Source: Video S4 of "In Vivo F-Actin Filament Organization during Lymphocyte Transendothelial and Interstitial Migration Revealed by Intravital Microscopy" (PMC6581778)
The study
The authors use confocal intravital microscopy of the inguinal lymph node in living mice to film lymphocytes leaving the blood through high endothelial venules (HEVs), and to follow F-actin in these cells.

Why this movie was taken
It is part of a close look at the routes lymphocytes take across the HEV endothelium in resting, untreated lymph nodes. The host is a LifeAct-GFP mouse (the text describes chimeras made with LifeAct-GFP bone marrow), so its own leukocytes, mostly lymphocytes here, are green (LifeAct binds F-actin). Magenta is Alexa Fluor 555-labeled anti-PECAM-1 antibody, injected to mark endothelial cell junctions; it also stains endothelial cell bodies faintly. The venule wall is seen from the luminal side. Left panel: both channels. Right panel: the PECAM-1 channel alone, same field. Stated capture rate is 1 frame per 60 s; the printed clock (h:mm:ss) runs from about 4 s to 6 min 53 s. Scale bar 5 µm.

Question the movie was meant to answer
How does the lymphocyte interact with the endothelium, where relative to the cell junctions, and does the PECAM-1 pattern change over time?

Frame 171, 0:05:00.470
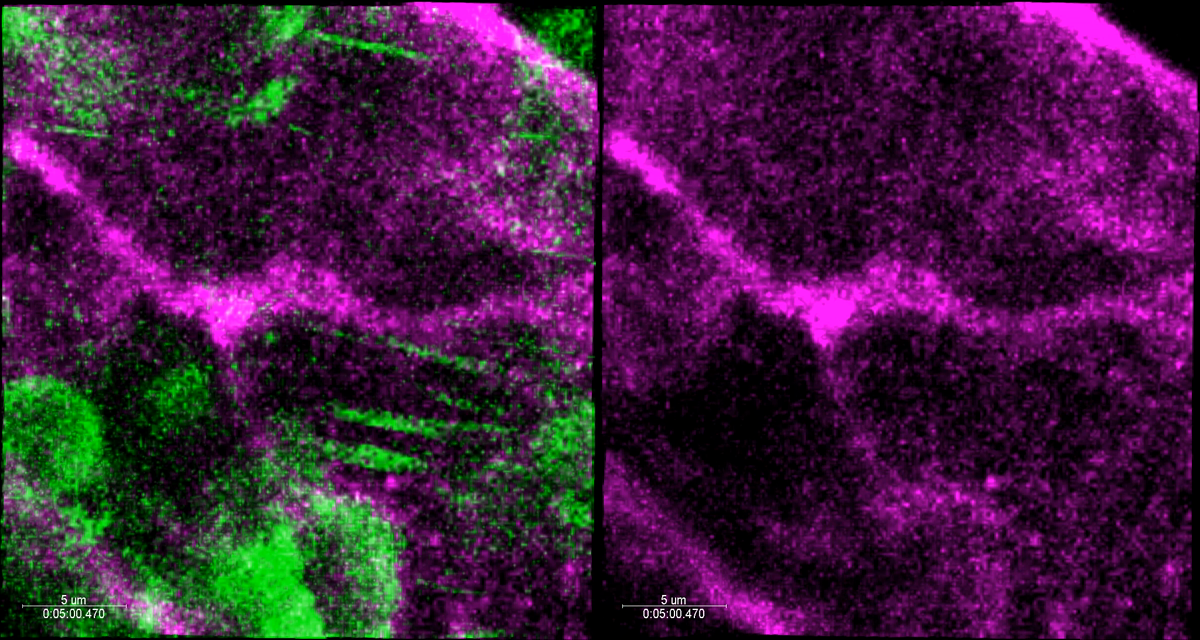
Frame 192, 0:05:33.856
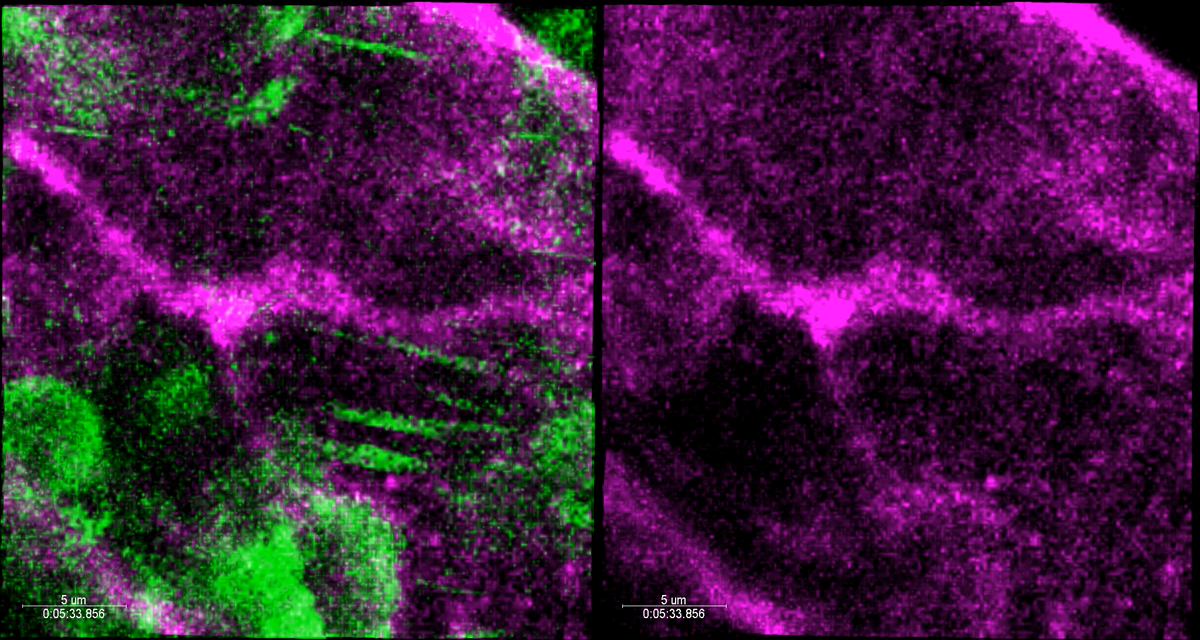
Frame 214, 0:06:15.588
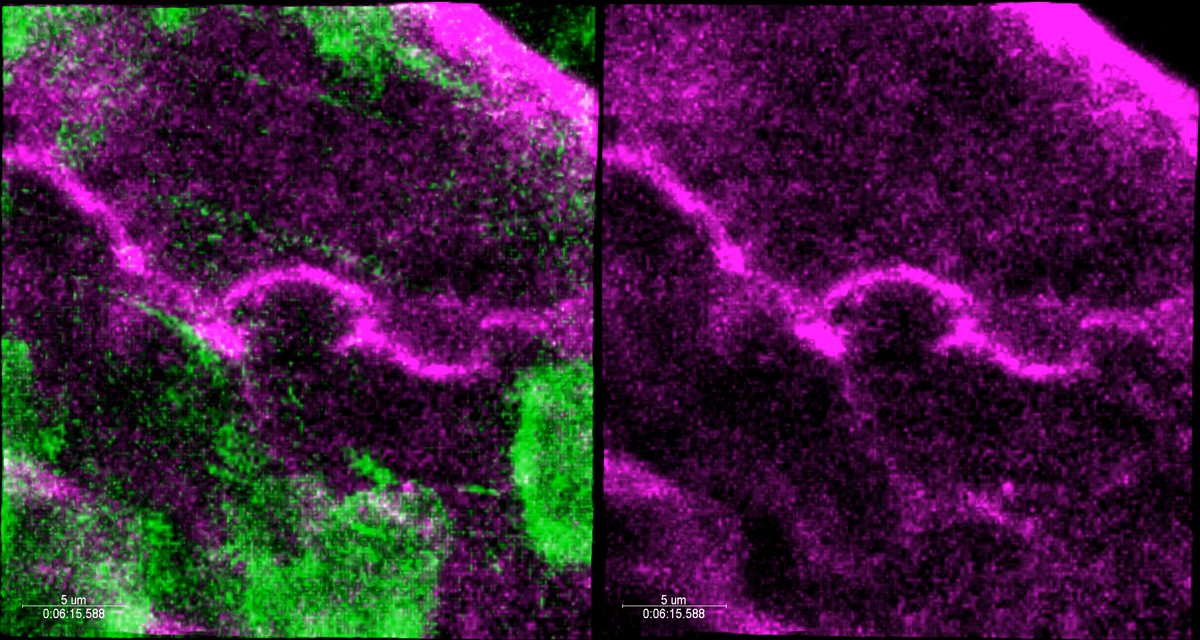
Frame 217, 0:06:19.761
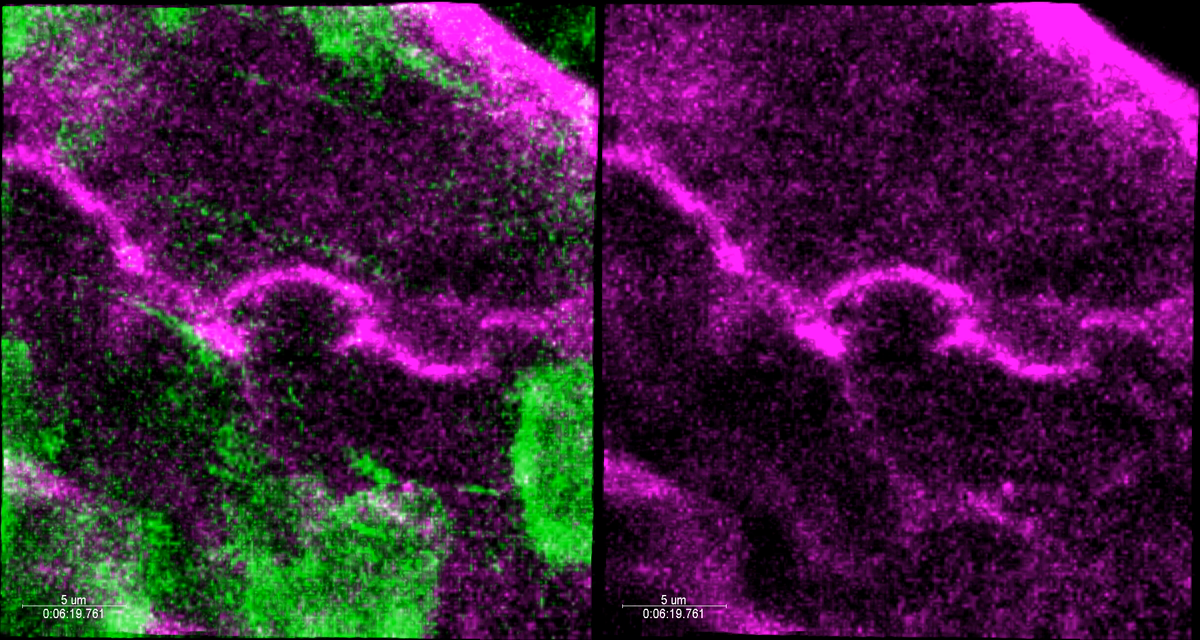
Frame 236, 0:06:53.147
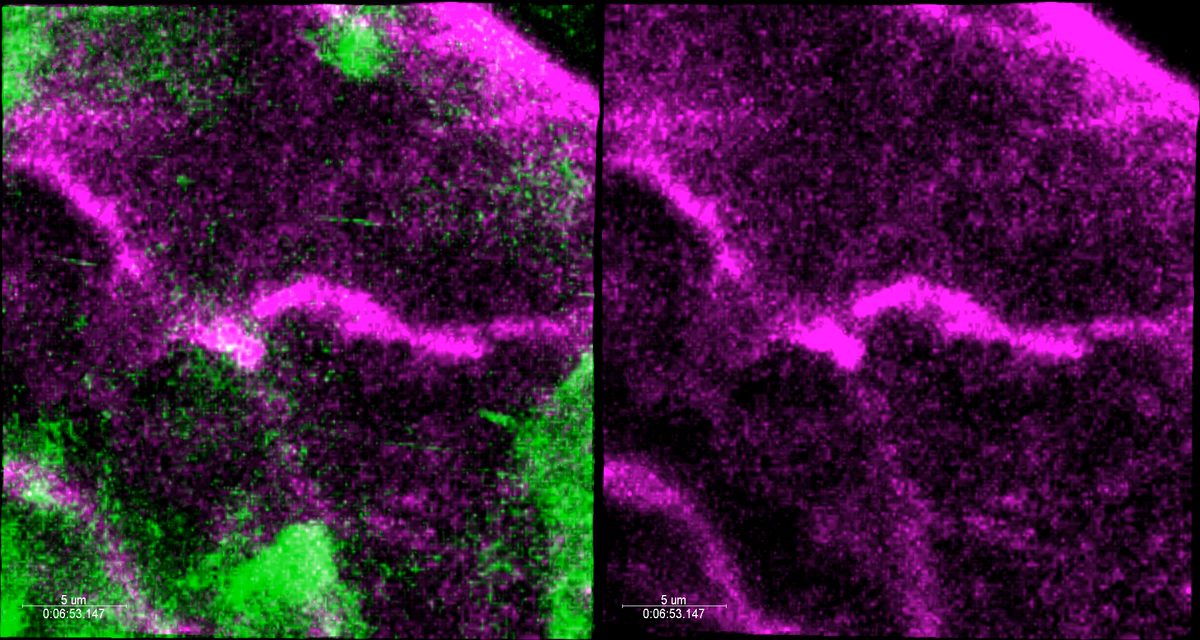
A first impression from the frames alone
The endothelial border rebuilds the same arch with no LifeAct-positive cell inside. Seen: after PECAM-1 became almost continuous at 5:00, the border bent again at the same place. It was patchy at 5:38, crisp and 6–7 µm across at 6:15, and lower by 6:53. This repeats the order and size of the first arch (1:52 patchy, 2:30 crisp, 3:07 relaxed), but the recess has no F-actin rim. Established: high endothelial venules can have shared crossing hot spots. Inference: an unlabelled leukocyte may be reusing a softened site, a cell beneath the endothelium may be pushing or re-entering from below, or the endothelial edge may be deforming by itself. A scalloped junction revealed by a height shift is the main ordinary alternative, because other borders change too.

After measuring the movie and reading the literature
A vessel-cell border bends twice, once seemingly empty
After one immune cell squeezed out of a lymph-node blood vessel, the border between lining cells bent into a similar arch at the same spot about three minutes later with no labelled cell visible inside, and the movie cannot say whether an unseen cell, a shift of a slanted border or the lining itself caused it.

One border in the venule wall bends twice at one place. The first bend holds a lymphocyte; the second, about three minutes later, looks empty. What made the second bend is untested: that needs the original z-stacks and a label for all leukocytes.

What is seen. The movie has 12 distinct images about 37 s apart. Arch height is 3.3-3.5 µm with the lymphocyte in place, 0.8 µm at 5:00, 2.7-2.8 µm at 5:38 and 6:15, and 1.5 µm at 6:53. So the empty arch stands on two clear images of one event. The left border of the field stays within 1.0 µm in 12 of 12 images; in Video S3, 11 of 12 images stay within 1.7 µm and the exception is an occupied pore. Recess green is about a tenth of the first arch's, although it is not below local reference.

What speaks against a true copy. The first lymphocyte cleared PECAM-1 beneath its arch; the second recess is no darker than the same area before the arch formed. The border there was broad and probably slanted from the first image, and narrowed at both crisp arches; the right-hand border was also near its narrowest then, which fits a change of view or of the whole wall. With the first lymphocyte over the site at 0:42 and 1:15, there was little arch.

Why 'no green' is not 'no cell'. One Video S3 image shows a lymphocyte-sized PECAM-1 ring with almost no LifeAct, perhaps an unlabelled leukocyte; irradiated chimeras have incomplete donor chimerism among T cells. In the 3D view of the first event the arch runs to or near the cut face of the volume. LifeAct-positive patches lay about 6 µm away, and at the arch's foot by 6:53.

Inference. I lean to an unseen leukocyte bending a pliable junction (about 45%), then to a shift of view or vessel shape (about 35%), then to autonomous endothelial bending (about 15%). None is shown. Reuse of HEV crossing sites is known, and junctional activity after a crossing is known in culture. What is left is one re-formed arch without a visible cell, absent from the one other movie that could test it (0 of 1).

The source paper does not report it in the passages read: Figure 3 stops at 3:07 and the legend says the junctions returned to their original pattern.

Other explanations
1. Change of viewing depth, tissue movement or vessel reshaping shows a junction already slanted or scalloped: about 35%. For: the zone was broad from the first image, and the right border was also near its narrowest at the two crisp images (1.08 and 1.13 µm, elsewhere mostly 1.2-1.7), so sharpening was not purely local; the right border bulged the other way at 6:15; the lower-left edge peak moved from 33 to 88 px along its test line from 4:22 to 6:15 and the upper-right wall drifted. Against: the left border gained no comparable bend; the paper calls its images Z-projections, so depth alone should not hide an arch unless the stack was cut there. Not tested with stacks.
2. Endothelial edge re-bends by itself: about 15%. For: junctional membrane activity rises after a first neutrophil crosses in cultured endothelium; no PECAM-1 clearing. Against: one event, no endothelial actin or membrane marker. Untested.
3. Noise, tracing or display artefact: about 5%. Against: two arched images, control borders.
Re-entry of the first lymphocyte from below is a sub-case of the preferred reading; untested.

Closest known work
Nearest: PMC9715433 (opened). T and B cells cross HEV endothelium repeatedly at the same sites, about 2.5 labelled cells per hot spot in 3 h and up to 12 endogenous cells in 1.5 h. Same: HEV, reused site. Left as new: one PECAM-1 arch re-formed with no visible cell, cause unknown.
PMC8437435 (opened): neutrophils follow one another at one junction in cultured inflamed endothelium and junctional protrusions become more dynamic after the first crossing. Differs: HUVEC, neutrophils, no re-formed arch described in the passages read.
PMC2250804 (opened): endothelial domes cover emigrating neutrophils in vivo; domes contain the cell.
PMC7968675 (opened): lower donor chimerism among CD4 and CD8 T cells after irradiation.
PMC6581778 (opened): the source.

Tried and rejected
Sub-region registration for drift gave ambiguous shifts; wall-edge positions used instead. Recess darkness as proof of a cell-shaped void: failed, 16-21 v 20 before the arch, though the same measure finds the first cell at 7. Tracing error: rejected by control borders. S5 and S6 as repeat tests: single time points. One right-border width (3:45) mis-traced to another structure (peak y 233) and is not used. Automatic scale-bar detection failed; about 20.8 px per µm comes from the printed bar.

